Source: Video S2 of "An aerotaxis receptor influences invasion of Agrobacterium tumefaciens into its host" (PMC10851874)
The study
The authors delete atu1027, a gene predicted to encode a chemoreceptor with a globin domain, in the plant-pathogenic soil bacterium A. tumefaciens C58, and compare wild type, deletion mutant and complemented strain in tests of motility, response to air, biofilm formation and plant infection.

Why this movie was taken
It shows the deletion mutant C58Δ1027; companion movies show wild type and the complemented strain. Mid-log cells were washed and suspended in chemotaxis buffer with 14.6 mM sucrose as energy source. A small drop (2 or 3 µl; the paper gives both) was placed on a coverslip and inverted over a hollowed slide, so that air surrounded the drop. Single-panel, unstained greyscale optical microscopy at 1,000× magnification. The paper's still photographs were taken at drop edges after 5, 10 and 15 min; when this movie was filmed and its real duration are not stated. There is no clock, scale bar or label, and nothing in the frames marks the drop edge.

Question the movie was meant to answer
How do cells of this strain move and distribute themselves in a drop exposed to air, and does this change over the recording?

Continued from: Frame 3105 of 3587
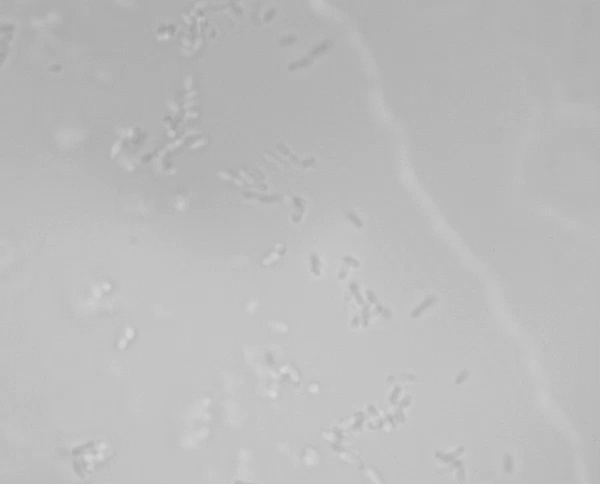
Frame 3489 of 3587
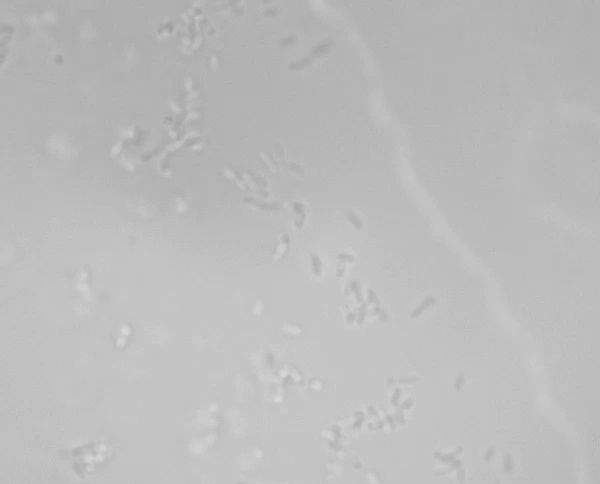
Most mutant cells end this interval as they began, but one cell near the band moves unlike the tethered ones. Late on, a faint rod arrives inside the band near an upright, stationary rod, seems to touch that rod's end, then smears into straight and curved streaks up to about two cell lengths long within single images. It finally settles beside the same rod and only rocks. Such streaks suggest brief flagellar swimming, though blending of successive images could lengthen them.

The rod tethered near the lowest large cluster swings back to the side away from the band, then out again, so its earlier shift was no aerotaxis. The blurred clump far from the band creeps about a cell length away from the slanted pair, while a blurred single rod nearer the clusters shifts partly the opposite way, so uniform flow cannot carry both. The body that had left the lowest cluster comes back to rest against its lower arm.

Near the splayed group, the rod that met the parallel rods tips through level to the other side with its near end still close, which strengthens a hinge-like contact. A rod below the uppermost cluster fades in and out at one place, probably pivoting on it. The cells still show no net shift relative to the band.

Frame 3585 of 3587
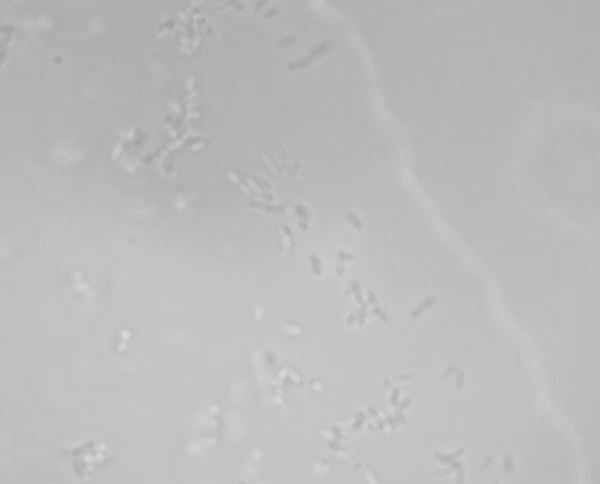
The mutant cells stay tethered to the end, with one last encounter near the lowest large cluster. A faint rod comes into view beside the cluster and moves about two cell lengths toward the band in only a few distinct images, until its end meets the rod tethered there. It could be a free cell arriving by weak swimming or diffusion; the contact may be polar adhesion or overlap in depth. The cell that streaked beside the upright rod nearer the band stays next to it, rocking by less than a cell length.

At the splayed group, the hinge-like rod swings back to its earlier side, supporting thermal pivoting on a flexible contact, while the lowest rod again closes on its neighbouring clump. The short pair below tips gradually toward upright and draws nearer.

The rod below the uppermost cluster keeps fading in and out at the cluster's edge, changing angle, so it is probably pivoting there rather than passing through.

The cells end without sustained runs or net shift relative to the band. Adhesion and Brownian motion explain most of what this movie shows; on its own it cannot show whether losing Atu1027 matters for air response.

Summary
*Agrobacterium* cells sense their surroundings through chemoreceptors that bias flagellar rotation. In a drop consuming oxygen, a globin-domain receptor such as Atu1027 might guide cells relative to air. Here, cells lacking it mostly stay in place. At frame 1 they already sit in loose groups on one side of the faint band. Rods and small groups rock, pivot and exchange contacts. An end-to-end pair swings both ways between frames 649 and 1033 and is still joined at 2281, while its contact with neighbouring cells shifts around 1750. A rod near the lowest cluster swings back and forth around one fixed point throughout. Such reversals fit Brownian motion on flexible tethers better than steady flagellar rotation. Some cells are free: a Y-shaped group parts from the rosette after about 1929 and drifts off, and faint cells glide through the open area (31–289, 385–600, 2251–2377). A few move faster: one covers over three cell lengths by 1135, one about five between 1873 and 1927, and one smears into streaks at 3391–3451. These may be weak or brief swimming. At 3585 the main groups persist, rearranged inside.

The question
This movie answers the question partly. The mutant cells move mainly by local pivoting and short wandering; their distribution stays clustered and uneven, and comparing frames 1, 1201, 1929, 2449 and 3585 shows no net gathering at the band. Rods that sharpen near it by 2449 come from refocusing, not recruitment. The file holds only about 280 distinct images, so fast swimmers would appear in one image at a time. In the wild-type and complemented movies, sampled about as sparsely, many rods do appear this way (about two and one and a half per image, against 0.2 here), and moving cells crowd along a similar bright contour. So the mutant drop shows far less swimming and no crowding at what is probably the drop edge. One drop per strain, with unknown recording times and fewer cells here, cannot tell a lost air response from reduced motility or a different drop.

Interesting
1. Bonds differ in strength: the end-to-end pair endures (649–2281) while side contacts slip and the Y-shaped group leaves the rosette. This could be unfinished division versus weak adhesion. Moderately sure of the difference, unsure of the cause. Test with a membrane dye for septa, lectin staining for polar polysaccharide, and an adhesin mutant.

2. Some single rods near the band keep the same position and angle (2449–3585), while another swings around one point on a ring less than a cell length in radius. The first may be attached along their length, the second only by a pole. Fairly sure of the two behaviours, less of the attachment. Test with z-stacks, gentle flow and surface-sensitive imaging.

3. Swimming is rare, though the flagellar genes were not targeted and both companion strains swim in the same kind of drop. The deletion, low oxygen, attachment or handling of this one drop could suppress it. Low confidence in any one cause. Test by tracking free cells of all three strains at a known frame rate and controlled oxygen, in repeated drops, with flagellar staining and a non-flagellated control.

